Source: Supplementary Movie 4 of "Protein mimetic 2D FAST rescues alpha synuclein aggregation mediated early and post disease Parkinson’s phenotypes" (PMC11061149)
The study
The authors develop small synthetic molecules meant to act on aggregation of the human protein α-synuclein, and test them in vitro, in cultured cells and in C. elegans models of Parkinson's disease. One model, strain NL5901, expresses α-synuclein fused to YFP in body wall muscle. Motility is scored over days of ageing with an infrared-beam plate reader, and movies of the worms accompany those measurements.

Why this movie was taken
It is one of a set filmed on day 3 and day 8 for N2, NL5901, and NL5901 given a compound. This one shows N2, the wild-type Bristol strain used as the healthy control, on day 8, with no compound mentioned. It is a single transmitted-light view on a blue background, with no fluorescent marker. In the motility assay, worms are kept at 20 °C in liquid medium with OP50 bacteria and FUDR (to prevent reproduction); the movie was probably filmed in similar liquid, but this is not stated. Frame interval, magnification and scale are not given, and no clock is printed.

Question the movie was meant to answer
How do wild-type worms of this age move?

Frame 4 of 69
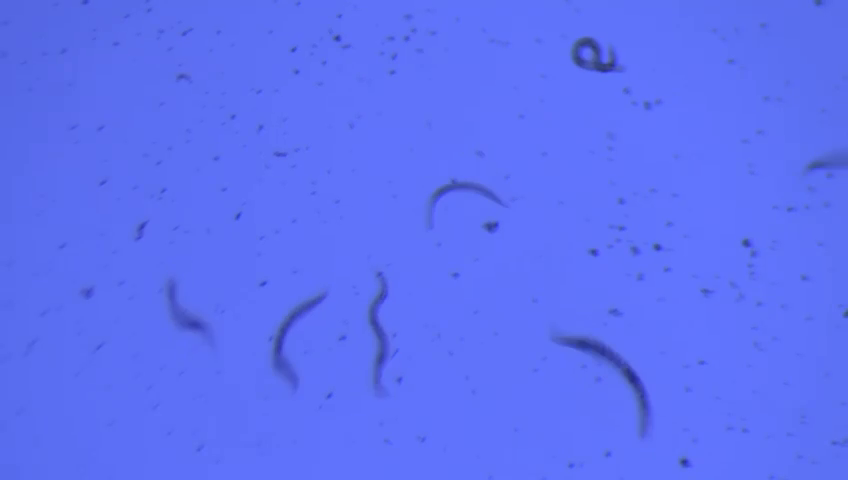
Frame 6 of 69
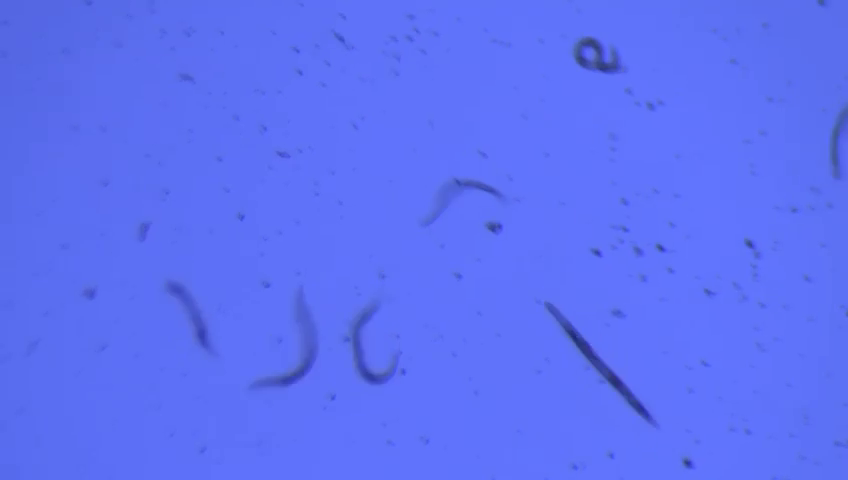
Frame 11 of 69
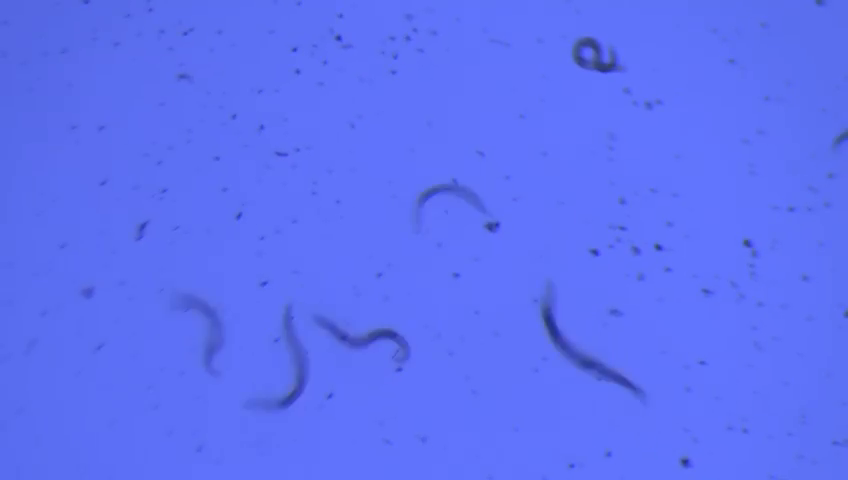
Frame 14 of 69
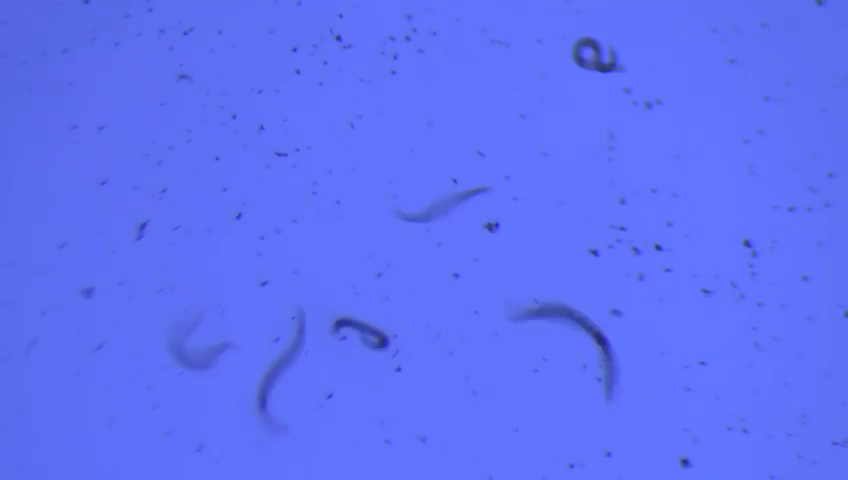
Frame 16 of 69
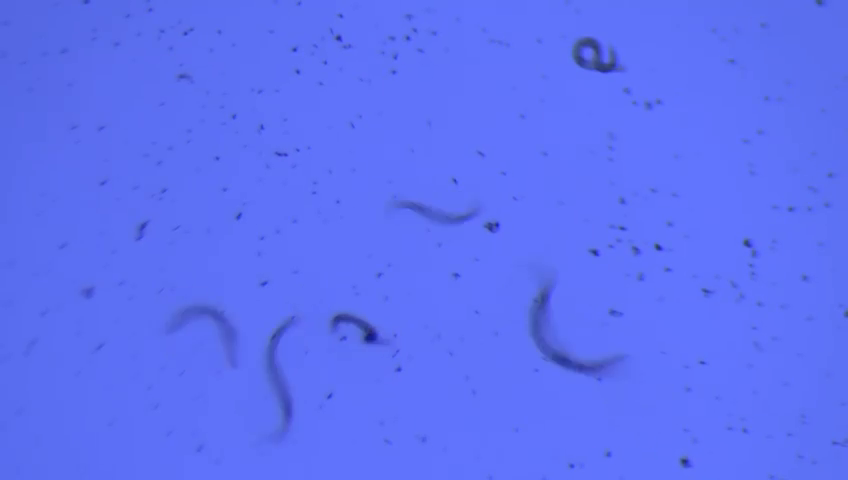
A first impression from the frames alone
The large worm's visible bends fade and return about every 30 frames, as if it slowly rolls about its long axis while swimming. Frames: the body looks straight at about 6-8, bends deeply at 14-34, is straight again at 37-39, bends deeply at 43-57, and is shallow by about 65-69. The flat spells are therefore centred about 30 frames apart, while the worm keeps advancing along its axis. The notes treat these as separate possible rolls; the even spacing is new. Established: planar dorsoventral bends point toward the viewer when a worm rolls by 90 degrees, and swimming C. elegans can roll in three dimensions. Inference: a slow, fairly steady roll underlies the beat, perhaps from a slight left-right imbalance in body wall muscle or a chiral body shape. Only two full flat spells and one partial one are seen, so periodicity is tentative. If real, counting bends from above would undercount strokes in a regular way.

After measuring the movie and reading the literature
Swimming worm slowly rolls as it beats
A large wild-type worm twice looks ruler-straight for about one stroke yet keeps moving forward, most likely because it has rolled so that its bends point toward the camera, a roll of swimming worms that was already measured in three dimensions in 2018.

The first reader's description holds for one worm and two of two full flat spells. The large worm in the wild-type day 8 movie is almost straight in frames 6-9 and 37-40 and bends deeply in between: fitted bend depth is 1-7 px in the flat spells and 44-54 px at the strongest strokes. The spells are about 31 frames, or eight strokes, apart. That is a single interval; a third spell is only suggested by bends shrinking to about 20 px as the movie ends.

Is the worm resting, or beating where the camera cannot see it? No side view or body marker exists, so roll must be inferred. Two measurements favour it. The worm keeps advancing along its own axis at 5.1 and 4.2 px per frame around the spells, against 5.2 +/- 1.6 while visibly bending. In the strictly flat frames the speed is lower, 4.6 and 3.6, but still not a stop. A worm this small cannot coast in water (established). Also, within each spell the straight outline shortens by 9-11% for one frame and recovers, as a bend pointing at the viewer would do. Flat frames are sharp while ordinary mid-stroke frames are blurred, no frames are duplicated and most other worms move throughout. I give roll 88%.

A steady roll is not established. A beat multiplied by a steady roll that reverses sign at each flat spell fits best (R2 0.75), above the version without reversal (0.695) or a simple pause (0.545). But abrupt turns with reversal fit nearly as well (0.73), and bends recover after the spells faster than a steady roll predicts. In Movie 5 another worm shows five flat, foreshortened spells at unchanged speed, with irregular gaps of 45, 59, 36, 39 and 60 frames. Movie 3 has one further case. Thus spells recur in 2 of 5 other movies, both of the NL5901 strain; even spacing recurs in 0 of 1 testable worm; and no other worm in this movie shows them. Muscle imbalance and chirality are untested.

The source paper uses these movies only to illustrate motility, scored by infrared beams. I found no mention of rolling in the passages, legends and Fig. 6 I read; images of Supplementary Figs 22-25 were not opened. The phenomenon is known: a 2018 light-field study reconstructed a swimming wild-type worm in 3D, found its beating plane rotating, and reported a ratio of 8.5 between beating and rolling terms (PMC6040744). A continuous turn here would take about 16 strokes, but one interval from one worm with unknown frame rate is not a new result. The finding is real but ordinary.

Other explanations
1. Pause or low-amplitude swimming with a truly straight body. For: sharp, straight frames; speed in the strictly flat frames is below the mean (4.6 and 3.6 against 5.3 px/frame). Against: it does not stop, and the straight outline shortens 9-11% for one frame and recovers. 9%.
2. Sampling artefact, the camera catching zero-crossings of the stroke. Against: zero-crossings are blurred and flats are sharp for four consecutive frames, about one full stroke. 1%.
3. Repeated frames or a camera or stage stall. Against: no duplicates, other worms move. For: the central worm nearly holds a C shape at 37-40, but not at 6-9. Under 1%.
4. Bulk flow carrying an idle worm. Against: motion is along the worm's own heading at near its usual speed. Fixed debris is a weak test, as it may be stuck to the floor. 2%.
5. Given a roll: rocking to 90 degrees and back, or discrete roll manoeuvres. For: irregular spacing in Movie 5; edge-on passages faster than a steady roll predicts. Against rocking: sign-reversing models fit better, modestly. Rocking about 40%; discrete turns are as good as steady roll on the fit.

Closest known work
PMC6040744 (light-field microscopy, PLoS One 2018; opened), the nearest: 3D midlines of one swimming wild-type worm in buffer; oscillation amplitude varies with the animal's orientation and the angles follow a rose curve, i.e. the beat plane rotates; k = 8.5 +/- 0.3, stated to be the first measurement of this 'rolling frequency'. Same: wild type, liquid, amplitude modulation by roll. Different: true 3D; on my reading of their formula a full turn takes ~8.5 strokes, against ~16 here if the turn is continuous; the worm here is labelled day 8. What is left as new: at most a slower rate in one older worm, not established.
Bilbao et al. (PNAS 2018), roll manoeuvres in 3D media: recalled from memory, an unread lead; the id I tried (PMC5910841) was not in the open collection and a title search did not return it.
PMC8439010 (gravitaxis; passages read): rotation of swimming direction toward gravity, not roll about the long axis.
PMC4102393 (CeleST 2D swim scoring; keyword search): no mention of roll, rotation or out-of-plane motion.
PMC10939432 and PMC3578814: abstracts only, not opened.

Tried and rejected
A threshold detector for flat spells across all movies could not serve as a rate comparison: it also flags immobile fragments, coils and slow NL5901 day 8 worms, and frame timing is unknown. Total darkness stays near 92-104k in and out of spells and does not separate roll from pause. The envelope in Movie 5 was tested for regular spacing and was irregular. Segment-wise phase fits were ambiguous about a half-stroke phase shift; the whole-record comparison favours reversal but not steady over abrupt turning.

